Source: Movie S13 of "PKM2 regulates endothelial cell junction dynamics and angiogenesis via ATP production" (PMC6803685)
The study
The authors silence PKM2 or inhibit its activity in endothelial cells and study cell-cell junctions, collective migration and blood vessel sprouting, in culture and in the mouse retina.

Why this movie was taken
It is one of a set of four comparing vehicle and shikonin, each without and with VEGF. This one is shikonin (described by the authors as a specific PKM2 inhibitor) without VEGF. The cells are human umbilical vein endothelial cells (HUVECs) in a monolayer, transduced with LifeAct-EGFP lentivirus, which labels F-actin (green, the only channel). There is one panel. Live confocal imaging at 37 °C, one frame per minute, 15 frames; the printed clock runs from 00:00 to 00:14 and is in hh:mm according to the legend, so 0 to 14 min. Scale bar 10 µm. Neither the junctions nor any other structure is labelled in the frames.

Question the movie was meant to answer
How does F-actin at the borders between neighbouring cells behave over time in shikonin-treated cells, compared with vehicle-treated cells?

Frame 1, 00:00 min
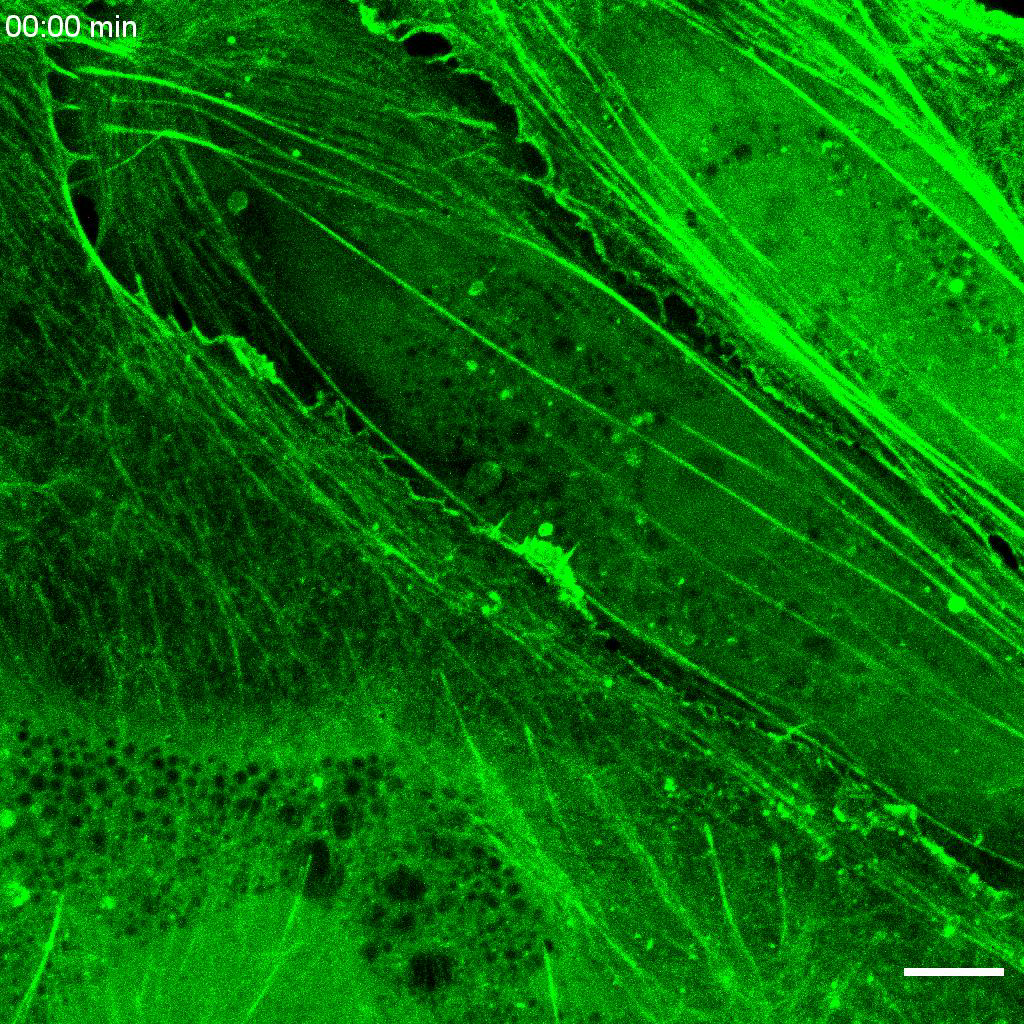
The endothelial cells form a monolayer, the lining that in vessels controls leakage and sprouting. VE-cadherin normally holds neighbours together and couples through catenins to F-actin. Branched actin pushes out small lamellipodia that renew contact, while myosin-driven stress fibres pull on it, and both processes consume ATP. PKM2 makes ATP late in glycolysis, so the experiment asks whether border actin still remodels when shikonin inhibits it, here without added VEGF.

LifeAct-EGFP shows an elongated cell lying between neighbours, with long, straight stress fibres running mostly parallel to its borders, so the cells are probably under tension along their length. The neighbour in the close-up carries an especially thick bundle just inside its edge. The border actin itself is uneven: thin, scalloped strands edge small F-actin-poor spaces, some crossed by short bridges, as if the cells hold on at discrete points. These spaces could be true gaps or thin, actin-poor overlaps; without a junction marker I cannot tell. On the opposite border, the cells have dense, spiky actin patches, probably local ruffles or lamellipodia with filopodia. Another cell contains many round, LifeAct-excluding bodies, perhaps vacuoles or lipid droplets. One frame cannot show whether any of this is dynamic or caused by shikonin.

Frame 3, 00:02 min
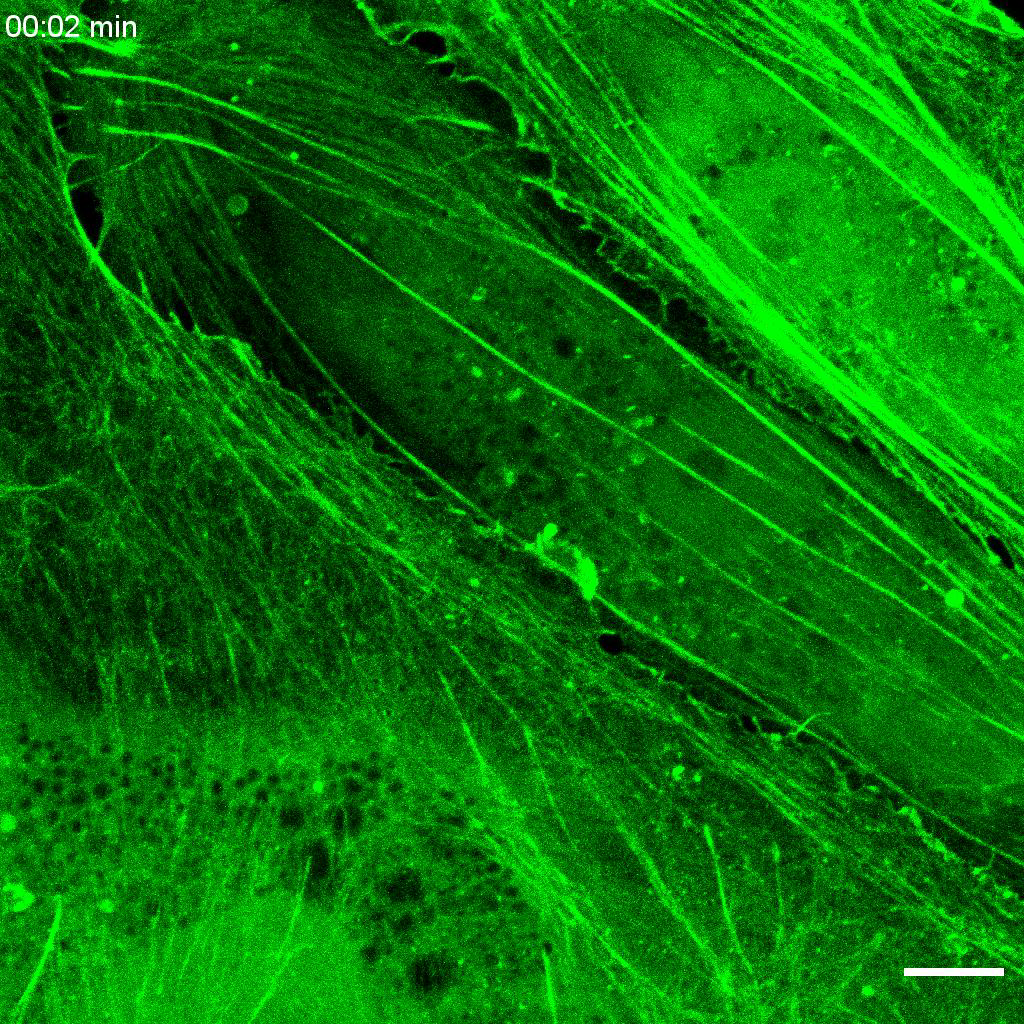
The cells are remodelling their border actin within a minute or two while their stress fibres keep their layout, so shikonin has not frozen the border network. On the elongated cell's lower border, the spiky patch thins by 1 min to an arc that bulges over that cell, its filopodium-like spikes pointing into it. This suggests the neighbour below is pushing the protrusion across the border, as junction-associated lamellipodia overlap the adjacent cell (PMC7815704). By 2 min the spikes are gone and the actin sits in two compact clumps, one linked to a round F-actin body that already lay beside the patch. That fits a lamellipodium or ruffle folding back as branched actin disassembles. The patch further up this border also shrinks to a thin edge.

Contacts loosen meanwhile. A small F-actin-poor space just beyond the clumps grows from about 1.4 to 3.6 µm², the openings at the cell's tip from about 8 to 14 µm² in total, and a loop on the opposite border opens. Signal in the darkest of these falls close to zero, so they are probably real gaps, though only a junction marker could prove it. A small focus change may add to the apparent widening, but not to the patch's rearrangement. Whether this is slower than normal needs the vehicle movie.

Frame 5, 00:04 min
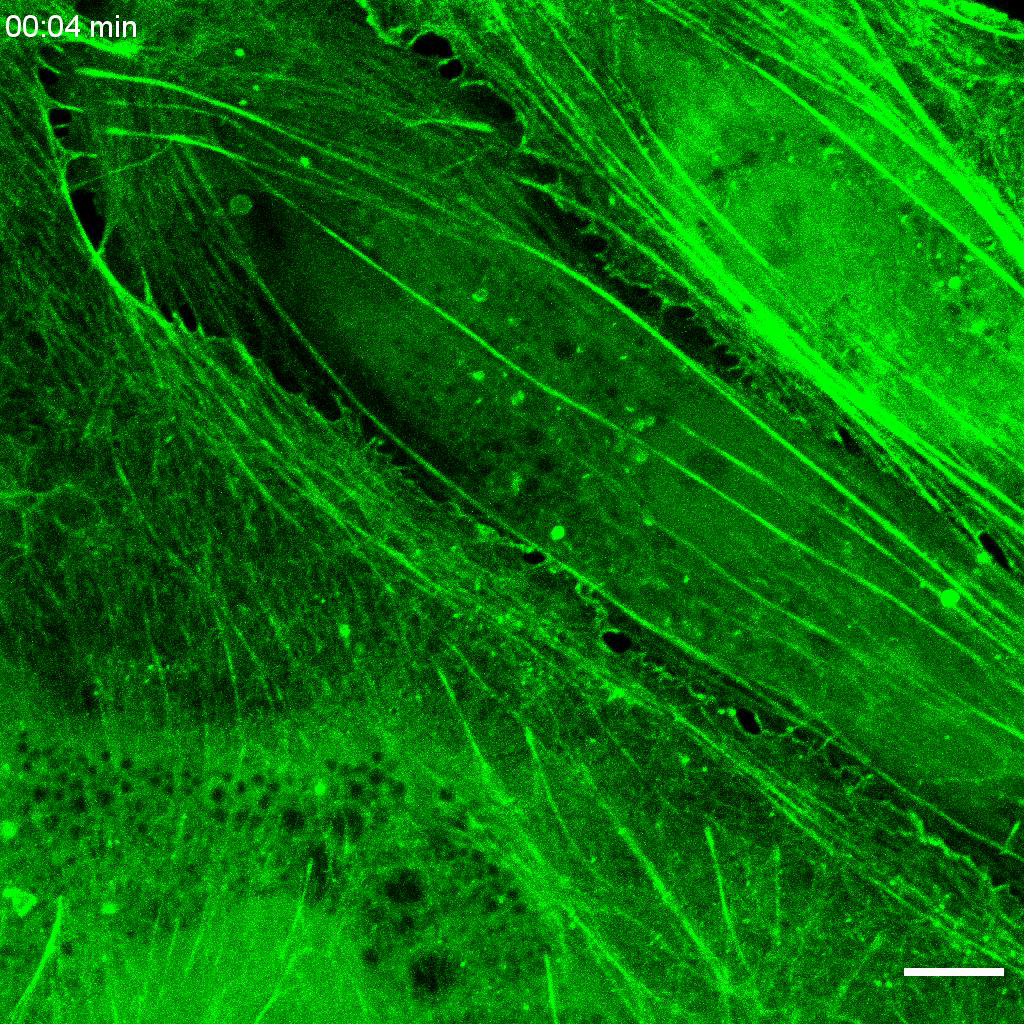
The cells finish dismantling the border ruffle, and the contact there loosens afterwards. Both actin clumps are gone by 3 min, and the round F-actin body beside them, present since the start, separates and shifts about 1 µm further into the elongated cell. It is therefore not a remnant left by the ruffle; it may be a macropinosome or another compact actin body. Thin scalloped strands now mark the border, and by 4 min a new F-actin-poor space of about 1.3 µm² opens where the ruffle had been. The order suggests that branched actin was reinforcing or covering this contact, and that tension parts the membranes once it is gone. The ruffle may instead have hidden an existing gap.

Further along this border another space enlarges and rounds, from about 1.1 to 2.8 µm², while the one seen opening earlier keeps its size. The openings at the cell's tip keep widening more slowly, and spaces become clearer on the opposite border, yet bridges and fine spikes remain, so the neighbours keep discrete holds. The main stress fibres barely move. Losses and openings are more obvious here than new protrusions, but without vehicle cells I cannot assign that to shikonin.

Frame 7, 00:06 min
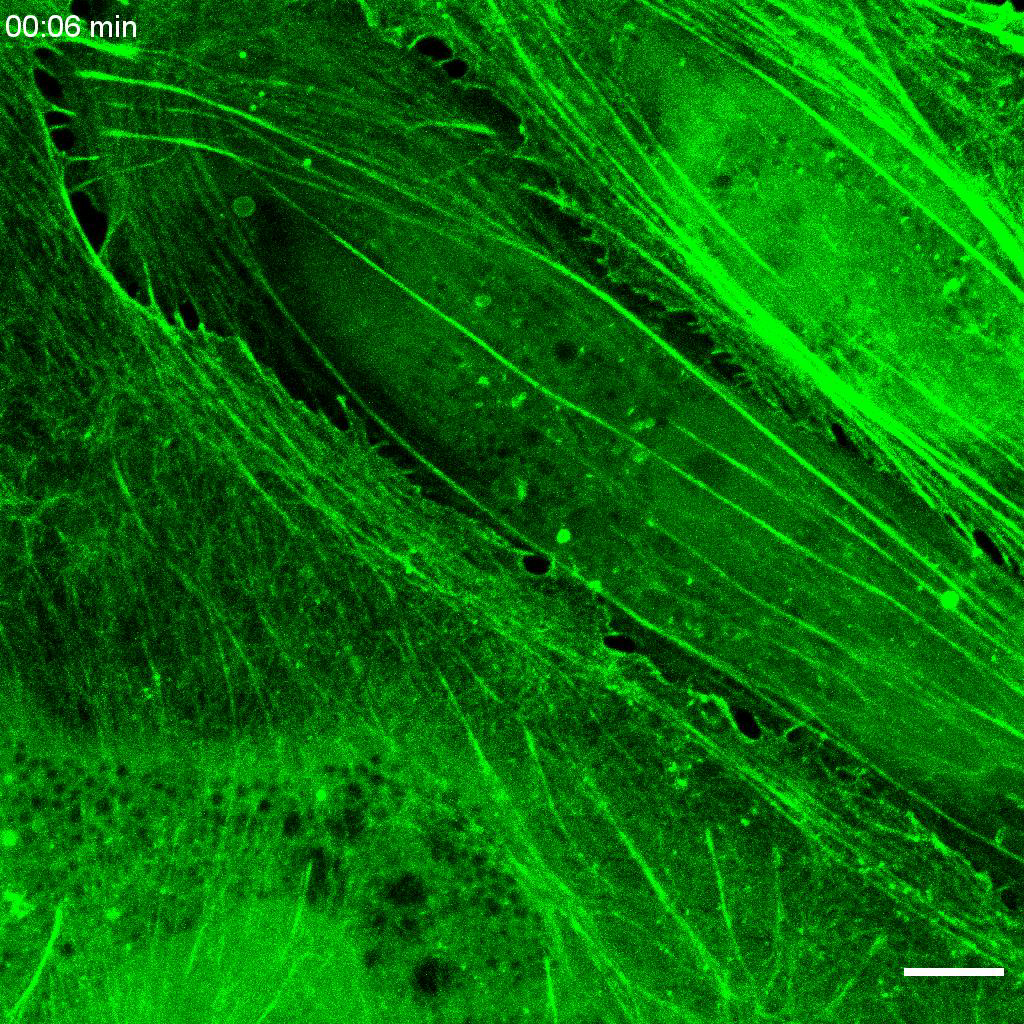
The cells briefly rebuild actin at the same border, though not enough to close the contact. By 5 min, scalloped strands between two F-actin-poor spaces have given way to a dense actin clump, which shrinks to a small spot by 6 min. This looks like a short burst of branched-actin assembly or a folding ruffle; strands collapsing together could look similar. Which of the two cells makes it cannot be told. The cells can still gather border actin within a minute under shikonin.

The space where the first ruffle disappeared doubles by 5 min to nearly 3 µm² and rounds up, so it is more than a passing flicker and fits membranes being pulled apart. The next space flattens instead. The one beyond it reaches about 4 µm² even as a thick actin strand begins to build beside it, so each contact is remodelling locally. On the opposite border, loops give way to comb-like spikes. The openings at the cell's tip widen steadily, from about 16 to 22 µm² in total, the most consistent change in these minutes. The main stress fibres keep their arrangement, probably holding steady tension on these contacts.

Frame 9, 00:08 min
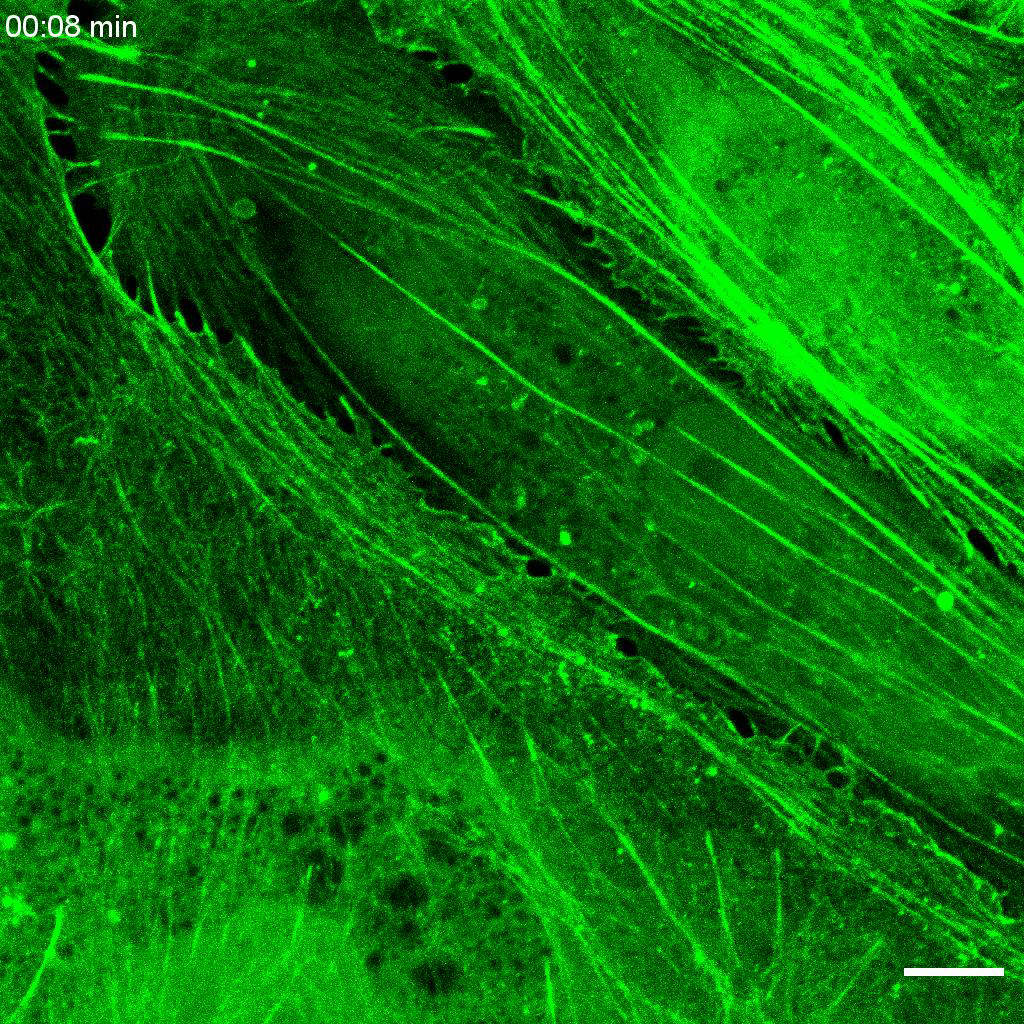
The cells again build border actin and dismantle it within about two minutes, and the gap beside it narrows and reopens in step. The thick strand further along the lower border is densest at 7 min, when the adjacent F-actin-poor space falls from about 4 to 2.2 µm²; by 8 min the strand has gone and the space is back to about 3.4 µm². That fits a small lamellipodium or ruffle covering part of the gap and then withdrawing, and supports my idea that branched actin helps cover these contacts. It is not the only influence: the space nearer the first ruffle halves, from about 4 to 2 µm², with no dense clump beside it.

Just beyond, faint loops resolve into a row of spaces separated by fine bridges, probably retraction fibres or filopodia holding discrete contacts. Further on, a ribbon of actin thickens at 7 min, then thins to scallops, so assembly continues under shikonin. The openings at the cell's tip widen and comb-like openings beside them become clearer, while one on the upper border is squeezed at 7 min beneath a thickened actin edge. The neighbour also gathers F-actin puncta behind its edge, possibly endocytic or adhesion-related. Stress fibres keep their layout.

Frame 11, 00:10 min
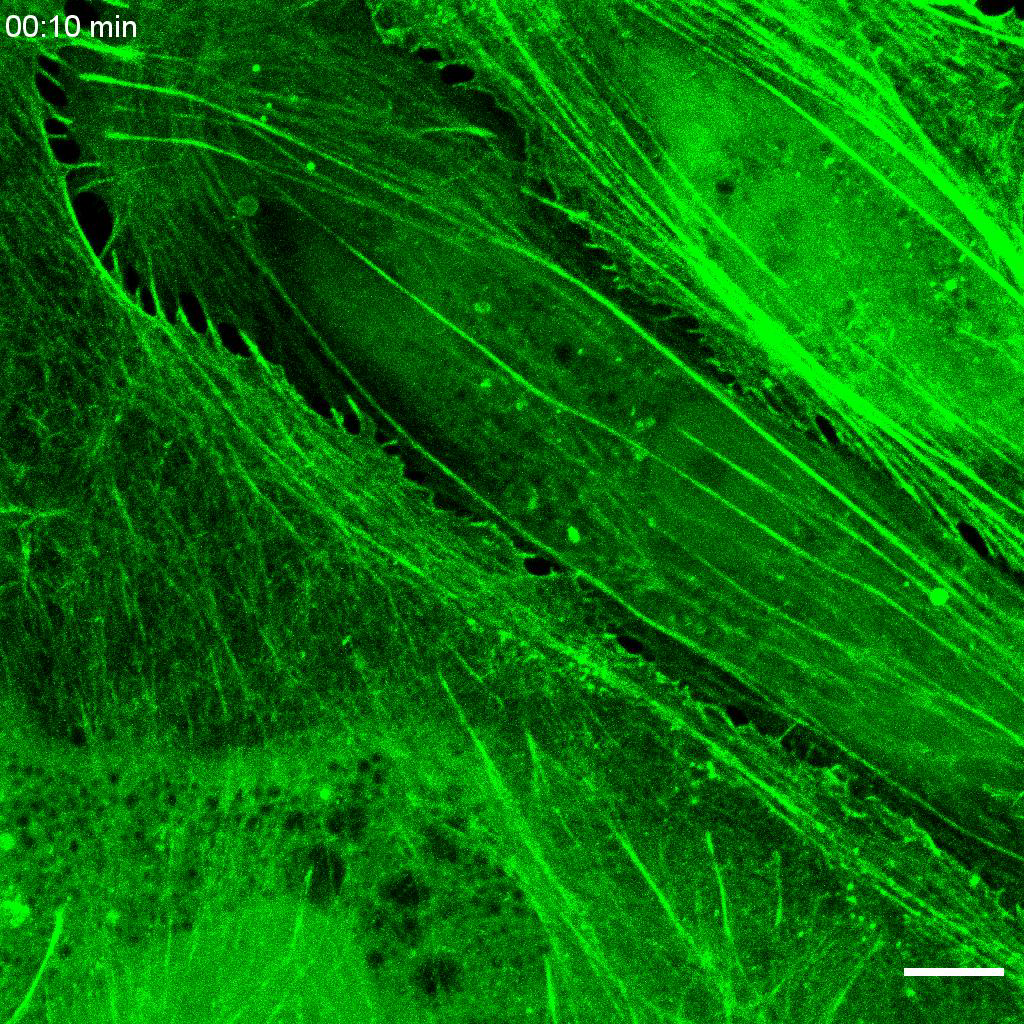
The cells briefly cover one small gap along the elongated cell's lower border while contacts near the tip keep loosening, so border remodelling runs in both directions under shikonin. In the bridged row, the last round F-actin-poor space is squeezed at 9 min and replaced by a dense actin clump at 10 min, probably a small lamellipodium or fold pushing membrane over it, though a small focus change could also hide a narrow opening. The larger spaces do not close. The two middle ones shrink at 9 min, one from about 3.4 to 2.1 µm², and recover slightly at 10 min, while the one where the first ruffle had been grows from about 2.5 to 3.4 µm². The gaps thus fluctuate independently. The ribbon further on breaks up, then partly re-forms.

Toward the tip, several spaces between the comb-like spikes widen and a new one opens fully by 10 min. The spikes are rooted in the neighbour's actin-rich edge and point into the elongated cell, so they are probably attachments that stretch as the two cells draw apart. On the opposite border, loops shrink into finer spikes. The neighbour's F-actin puncta become more numerous behind its edge. Stress fibres keep their arrangement.

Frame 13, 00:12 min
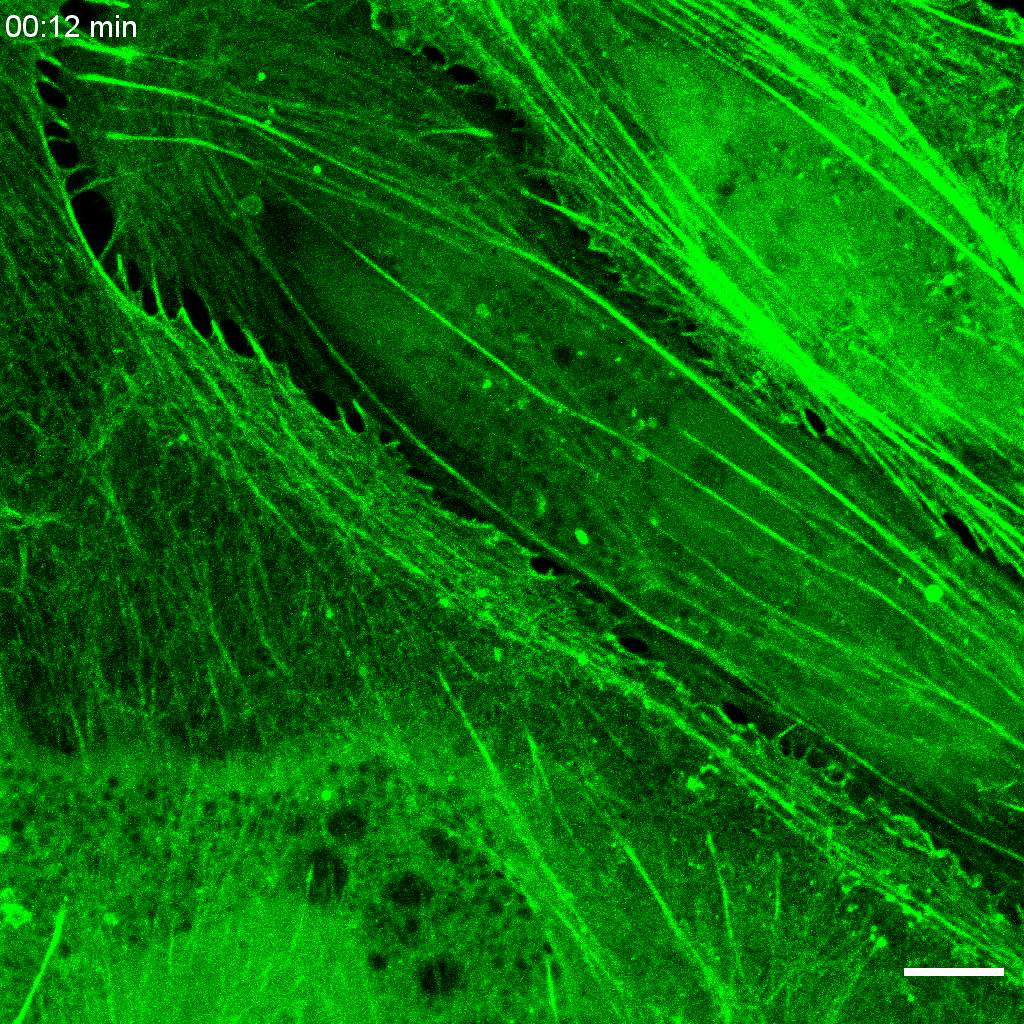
The cells do not hold the closure seen at 10 min: it reverses within a minute, so that clump was another short-lived actin burst or fold rather than a lasting seal. By 11 min the clump on the elongated cell's lower border has dispersed, and by 12 min a row of small, round F-actin-poor spaces lies there, separated by fine bridges and one actin-edged loop. The flattened space nearby reopens a little, while the next changes little. Further on, the ribbon folds into paired, looped strands, so border actin is still rearranging under shikonin.

Toward the tip, the openings keep widening, to about 33 µm² in total at the tip itself, and on the upper border new small spaces line up, probably as membrane retracts between remaining attachments. Just inside its edge, the neighbour gathers puncta into a ring-like cluster that compacts, perhaps a small ruffle or endocytic actin. Stress fibres persist, consistent with sustained tension.

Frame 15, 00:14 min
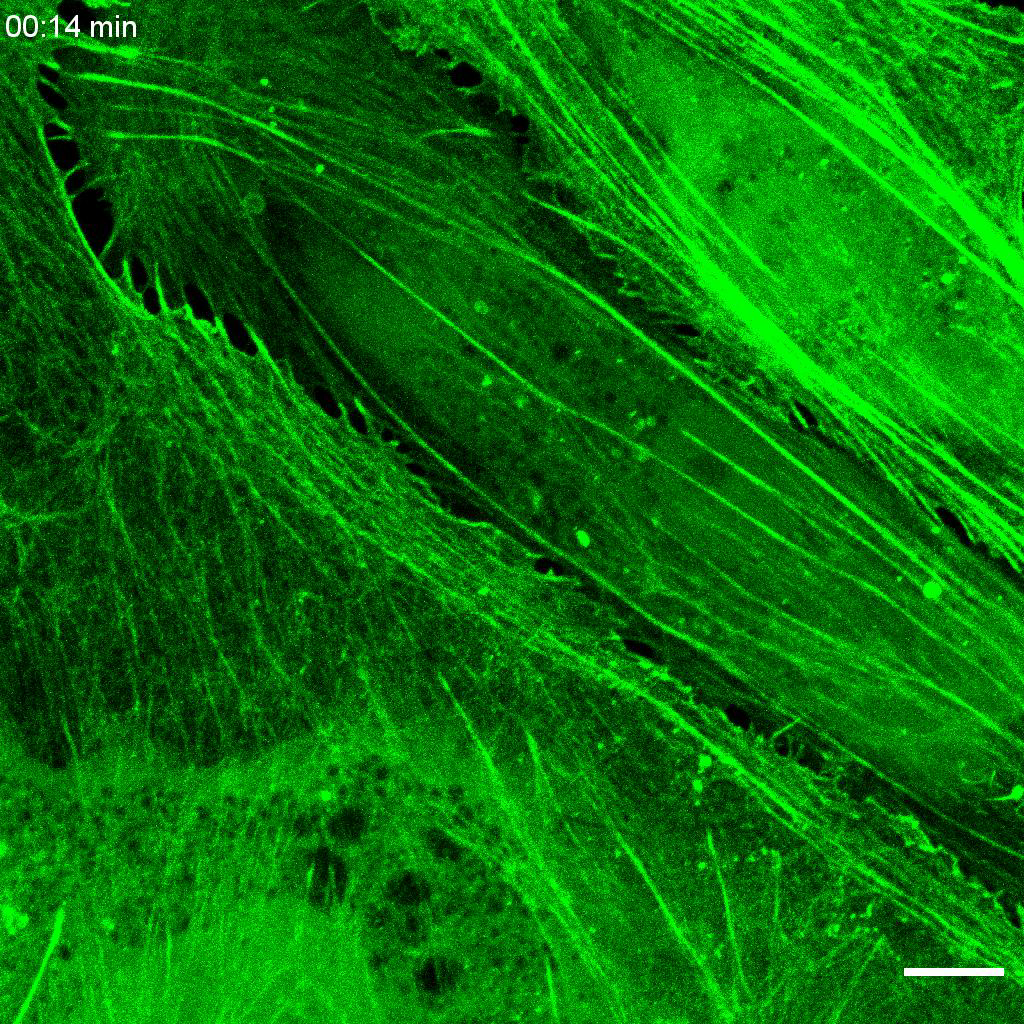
The cells keep reworking their border actin to the end of the recording, while the larger openings near the elongated cell's tip mostly persist and no longer clearly widen. Retraction there has probably slowed, with actin-rich bridges still holding. On the upper border, small spaces round up and separate while ragged actin gathers beside them at 14 min, so loosening and local assembly, perhaps a ruffle, occur side by side. On the lower border, the bridged row loses its actin loop and becomes fewer, less regular spaces, while the ribbon beyond refolds.

The neighbour also rearranges the fine actin mesh behind its edge: thin fibres shift and look longer and more continuous, though a small focus change may contribute. Its puncta cluster spreads, then contracts to a few spots, while thick stress fibres stay put.

Border actin therefore remains dynamic for 14 min under shikonin, on a steadier stress-fibre scaffold. Only the vehicle movie can show whether its turnover or openings are abnormal.

